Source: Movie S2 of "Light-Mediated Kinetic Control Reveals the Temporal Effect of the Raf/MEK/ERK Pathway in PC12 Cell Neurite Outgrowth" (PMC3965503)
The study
The authors build a light-gated system from the plant protein pair CRY2PHR and CIBN, which interact in a blue-light-dependent way, to manipulate Raf/MEK/ERK signalling in cultured mammalian cells without growth factors, and test its effects on cell behaviour.

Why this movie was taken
It is part of the basic testing of the system. NIH 3T3 fibroblasts carry three constructs: CIBN-CaaX (targeted to the plasma membrane, not fluorescent), CRY2PHR-mCherry-Raf1 and ERK2-GFP. Cells were serum-starved for 24 h. Top panel, red: location of CRY2PHR-mCherry-Raf1. Bottom panel, green: location of ERK2-GFP (labelled Erk-GFP) in the same field. Confocal microscope, 60x objective. The 488-nm laser is the blue stimulation light, applied as an 80 ms scan every 10 s; the 561-nm laser images mCherry and does not stimulate the pair. The printed clock runs from 0 to 670 s over 68 frames, about 10 s apart. Scale bar 20 µm.

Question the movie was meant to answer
Does the distribution of the Raf1 fusion or of ERK2 within the cell change during blue-light stimulation, and if so, where and when?

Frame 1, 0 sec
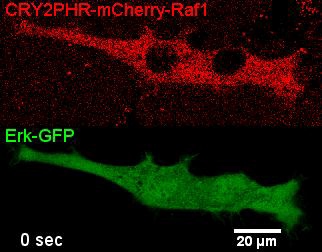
The Raf1 fusion is still cytosolic in this starved fibroblast, as expected if the light switch has not yet engaged. Normally, growth-factor receptors load Ras with GTP, and Ras draws Raf1 to the plasma membrane, where it is activated. Raf1 then phosphorylates MEK, MEK phosphorylates ERK, and some of the active ERK enters the nucleus to act on transcription factors. Here the receptor and Ras steps are bypassed: blue light excites CRY2PHR, which should bind CIBN held at the membrane by its CaaX lipid anchor and carry Raf1 with it. The test is whether that relocation happens and whether ERK2 then moves.

At the start, CRY2PHR-mCherry-Raf1 fills the cytoplasm and the long process, with no rim along the cell edge, and is kept out of two round nuclei. The two nuclei share what looks like continuous cytoplasm, so this is probably one binucleate cell, though two closely apposed cells are possible. ERK2-GFP spreads through cytoplasm and nuclei alike, the nuclear regions at most slightly brighter. Serum-starved cells usually hold much ERK in the cytoplasm by binding MEK; overexpressed ERK2 may exceed that anchoring capacity, which could explain the nuclear pool here. Its presence alone does not show that ERK is active.

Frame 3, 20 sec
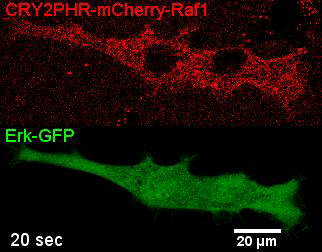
Blue light appears to have engaged the switch: the Raf1 fusion is leaving the cytosol and beginning to collect at the plasma membrane, probably as photoexcited CRY2PHR binds CIBN-CaaX. By 10 s the cytoplasm has dimmed and become patchier, and by 20 s Raf1 traces parts of the cell margin: the concave edges near the broad end, a thin line where the membrane passes beside one nucleus, and the short spikes. Bleaching could add to the dimming but would not sharpen these edges. Much Raf1 still lies inside the outline, as unbound protein or on membrane above and below the focal plane. Such speed fits diffusion and capture of existing protein, with no synthesis needed.

ERK2-GFP shows no clear redistribution between cytoplasm and nuclei. That is expected if MEK and ERK must first be phosphorylated before ERK2 builds up in nuclei; Raf1 at the membrane does not by itself show that the cascade is active.

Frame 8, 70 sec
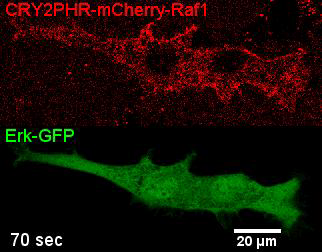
ERK2 now appears to be starting to accumulate in the nuclei, about a minute after Raf1 began to be recruited. Nuclear ERK2 stays level through 60 s; by 70 s both nuclei have risen together by about 6%, while the cytoplasm between them begins to dim. Membrane-held Raf1 is probably activating MEK; phosphorylated ERK2 would then leave its cytoplasmic anchors and enter or be retained in nuclei. A minute's delay would fit the time needed to activate two kinases in turn and move protein through the pores. The contrast is still small and a focus shift could contribute, so it needs to keep growing.

Raf1 recruitment has meanwhile continued: the interior of the cell body has lost roughly half its signal since the start, while the signal along its edge has about doubled. From about 50 s the fusion traces the concave margin between the two upper spikes more sharply, and it marks a thin protrusion on the lower edge where ERK2-GFP is faint. Such thin regions hold much membrane but little cytosol, so they should favour a membrane-bound protein over a soluble one. Raf1 remains excluded from the nuclei, so ERK2, not Raf1, seems to carry the signal inward.

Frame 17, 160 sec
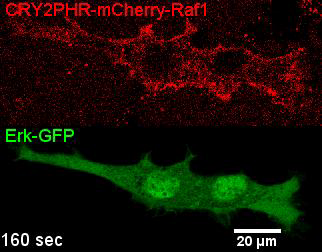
ERK2 is now clearly accumulating in the nuclei, which supports the tentative reading at 70 s. Both nuclei brighten together and progressively: they are distinct by about 120 s and strongest at 160 s, while the cytoplasm around them dims. That opposite change points to existing ERK2 moving inward; a focus shift would be unlikely to produce such steady growth in both nuclei. Phosphorylation by MEK probably frees ERK2 from its cytoplasmic anchor, letting it pass through nuclear pores and be retained by nuclear partners, though location alone does not measure phosphorylation. Small dark spots inside the nuclei are probably nucleoli, which ERK2 enters less.

Raf1 meanwhile keeps moving from cytosol to membrane. The interior thins, especially around the nucleus nearer the long process, while the lower margin and the spikes become sharper and brighter. Recruitment therefore began within tens of seconds but is still building after two minutes, perhaps because each brief light pulse converts only part of the CRY2PHR pool.

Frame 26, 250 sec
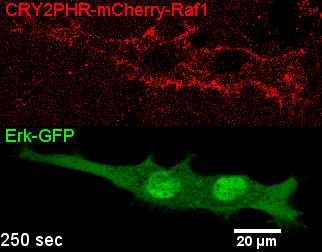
The cell is holding Raf1 at the membrane while ERK2 keeps building up in the nuclei, so sustained light pulses are probably still driving the cascade. Both nuclei stand out more sharply than at 160 s, now mainly because they brighten further; the cytoplasm around them dims by only a few percent. The gain is slower than before 160 s, without an obvious onset. Nuclear ERK2 level reflects import and retention against export; its continued rise suggests that inward movement and retention still outweigh export, and that phosphatases have not yet reversed the response.

The two nuclei, equal until about 160 s, now part slightly: the one nearer the broad end gains about 17% over this interval and the other about 10%. They share what looks like one cytoplasm, so differing height in the optical section is a likelier cause than different signalling.

Raf1 still lines the lower margin and the thin edge beside the nucleus nearer the broad end, while the interior signal falls. The edges no longer gain and the long process also weakens, so bleaching or a small focus change may contribute, and continued recruitment is less certain than before.

The small Raf1-rich protrusion on the lower edge flattens between about 220 and 250 s, probably by local retraction; fibroblast edges also fluctuate spontaneously, so one such change does not show a response to light.

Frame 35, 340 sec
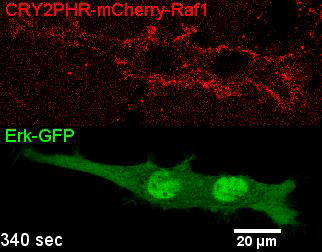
The nuclear ERK2 response now seems to be approaching a plateau, with import and retention probably coming into balance with export. Both nuclei stay strongly loaded and gain only a little over these 90 s, far less than between 70 and 160 s. Nothing suggests adaptation: ERK2 has not begun returning to the cytoplasm. Raf1 still outlines the membrane, so the input is probably being sustained by repeated light pulses.

The cell edge is more active. From about 300 s, a thin sheet spreads outward from the lower margin below the nucleus nearer the broad end, rich in Raf1 but almost empty of ERK2-GFP, as expected where membrane is plentiful and cytosol scarce. Actin polymerization probably drives it, though actin is not labelled. The spike above the other nucleus loses ERK2-GFP while Raf1 remains, so it is probably thinning rather than fully retracting. ERK signalling can promote protrusion, but without an unstimulated comparison these could be ordinary fibroblast edge movements.

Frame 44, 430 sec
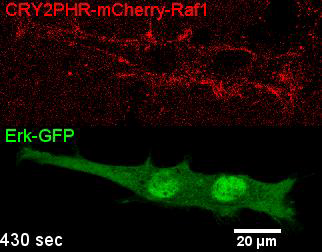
The cell holds its response near the plateau, so import and retention of ERK2 still roughly match export. The nucleus nearer the broad end barely changes, but the one nearer the long process softens gradually by about 7% after 340 s, and its bright outline shrinks. The cytoplasm does not brighten clearly in return, so a tilt or change in nuclear height is a likelier cause than ERK2 export from that nucleus alone.

Raf1 remains on the membrane. It draws two thin, clearly separated lines along the edges of the long process, which suggests that the weakening there at 250 s was not simply loss of membrane-bound protein. A narrow spur rich in Raf1, which has appeared since about 300 s on the lower margin at the base of that process, now also holds ERK2-GFP.

The sheet below the nucleus nearer the broad end persists, and ERK2-GFP becomes visible in it by about 400–430 s, probably as it thickens and cytosol enters. Raf1 gathers there into short streaks, perhaps membrane folds or ruffles. The spike above the other nucleus regains ERK2-GFP as a sharp point, so its thinning was temporary. Meanwhile the lobes at the broad end narrow, probably by local retraction. Such mixed extension and retraction gives no clear light-driven direction.

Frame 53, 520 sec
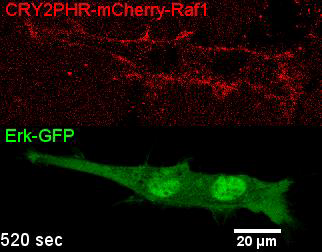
The cell is largely sustaining its signalling response: Raf1 stays on the membrane and both nuclei remain well loaded with ERK2. Their contrast with the cytoplasm beside them slips by several percent over this interval, and in both nuclei together, because the cytoplasm between them brightens while the nuclei stay level or dim slightly. The nucleus nearer the long process remains the fainter and its outline the smaller, but neither nucleus drops suddenly. A small return of ERK2 to the cytoplasm is possible; thickening of a slowly contracting cell body would look the same.

The edges keep remodelling. The tip of the long process draws in gradually by roughly 3 µm, probably through actomyosin contraction and weakening adhesion, while the lower lobe at the broad end fills out into a wedge. Below the nearby nucleus, ERK2-GFP withdraws from the sheet, leaving faint spikes, but Raf1 still marks a triangular patch; the thickening I inferred at 430 s was therefore probably transient. The spike above the other nucleus likewise thins again. Retraction at one end and spreading at the other could hint at polarity, but light dependence remains untested.

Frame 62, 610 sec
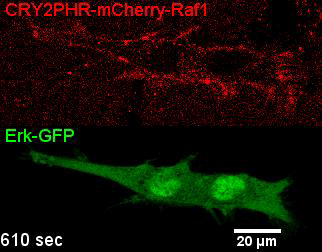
The cell still keeps ERK2 concentrated in both nuclei, and Raf1 still outlines much of the membrane, though against a noisy background. The plateau is no longer quite flat: both nuclei dim by a few percent while the cytoplasm beside them, especially toward the broad end, holds or brightens. Since both nuclei change together, this is not a peculiarity of the one nearer the long process. Partial ERK2 export through phosphatases or feedback could produce it, but so could mild bleaching together with thickening of the cell body, and the response is far from reversed after ten minutes of pulses.

The edges remain active. The Raf1-marked spike above the nucleus nearer the long process lengthens, leans toward the broad end by about 560–580 s, then shortens into a ridge along the margin. The neighbouring spike extends steadily, and ERK2-GFP fills its base and part of its length. Below the other nucleus, ERK2-GFP re-enters finger-like projections, probably actin-supported. At the broad end the notch deepens and the lower wedge narrows to a point, so the polarity I suggested at 520 s looks weaker. Fine threads beyond the long process's tip are probably retraction fibres still attached to the substrate.

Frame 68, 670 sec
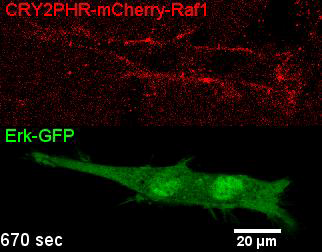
The cell ends the recording with its signalling state mostly held: Raf1 stays on the membrane and ERK2 stays concentrated in both nuclei. The slow softening continues, however, in both nuclei at once. Since 340 s they have dimmed by about 12% and their contrast with the cytoplasm between them has fallen by nearly a fifth. In fibroblasts given PDGF, nuclear ERK peaks within 10 min and then declines steeply (PMC4023404); here the loss is small. It may be partial export, but ERK2-GFP in the long process dims by a similar amount as the cell body contracts, so bleaching and thickening could explain it. Repeated pulses probably keep renewing CRY2PHR–CIBN pairs as they decay in the dark. Over the whole movie, Raf1 moved first, within about 20 s, and ERK2 followed from about 60–70 s, levelling by about five to six minutes. That order fits Raf1 acting through MEK, but this movie has no dark or CRY2-only control, and ERK2 location does not measure its phosphorylation.

The edges continue their local turnover. The ridge above the nucleus nearer the long process flattens into the margin, where Raf1 still lines it, and the neighbouring spike stops extending and shortens slightly, while the lower point at the broad end lengthens a little. Below the nearby nucleus, the Raf1 patch fades and ERK2-GFP is left in thin fingers, probably as the sheet between them withdraws.

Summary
Blue light excites CRY2PHR, which should bind CIBN held at the plasma membrane and bring Raf1 with it, bypassing growth-factor receptors and Ras. Raf1 at the membrane can then activate MEK, and MEK phosphorylates ERK2, which favours ERK2's build-up in nuclei.

In this starved fibroblast, probably binucleate, the Raf1 fusion began in the cytosol, excluded from both nuclei, while ERK2-GFP was nearly even throughout. Raf1 started collecting at the cell edges by 20 s; edge signal about doubled by 70 s and peaked near 160 s, while the cytosol kept thinning for minutes. Nuclear ERK2 stayed level through 60 s, rose in both nuclei from 70 s, passed half its gain at about 150 s and levelled by 340 s, as the cytoplasm dimmed mainly before 160 s. Both nuclei remained enriched at 670 s, but had slowly dimmed by about 12%, and their contrast with nearby cytoplasm fell by nearly a fifth. Partial return of ERK2 is possible; bleaching and thickening of the contracting cell body could also explain this. Cell edges extended and retracted throughout, while the long process shortened.

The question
Yes, both proteins redistribute. Raf1 moves from cytosol to plasma membrane: the even cytosolic fill at 0 s gives way to edge signal from 20 s, clearer at 70 s, and to thin outlines at 340–670 s. ERK2 moves from cytoplasm into both nuclei, faintly at 70 s, clearly by 160 s and strongly at 340 s, about a minute behind Raf1.

The movie answers where and when clearly for this cell, although Raf1's noisy, fading signal makes the end of recruitment uncertain. It answers cause only partly: there is no dark period, CIBN-free control or MEK inhibition, and phosphorylation is not measured. The study's companion movies help: Raf1's membrane rim fades after light stops (Movie S1), nuclear ERK2 is lower again at the start of each new light cycle (Movie S5), and a neighbour with little Raf1 fusion shows much less nuclear gain under the same light (Movie S3).

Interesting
Raf1 becomes patchy along the membrane, at the broad end from about 70 s and in bright streaks below the nuclei later (340–670 s). Membrane recruitment is known to enhance light-driven CRY2 clustering (PMC5601944) and could contribute, but membrane folds are equally plausible. I am confident of the patches, not their cause. A membrane-dye co-label and an oligomerization-deficient CRY2 would separate these.

The two nuclei load together until about 160 s, then part: the one nearer the long process is about 6% fainter by 250 s and 12% fainter by 370 s, and the gap then holds. Tilt or height is likeliest; different ERK2 import or export is possible. I am confident of the gap but not that ERK2 concentration differs. Z-stacks with a nuclear marker and ERK activity reporter would test it.

The long process's tip draws in by about 6 µm overall, while Raf1-rich, ERK2-poor sheets and spikes turn over elsewhere. The retraction is clear, but its link to signalling is a guess, since fibroblast edges move spontaneously. Compare many cells in light, dark, and light with MEK inhibitor, imaging actin and adhesions.

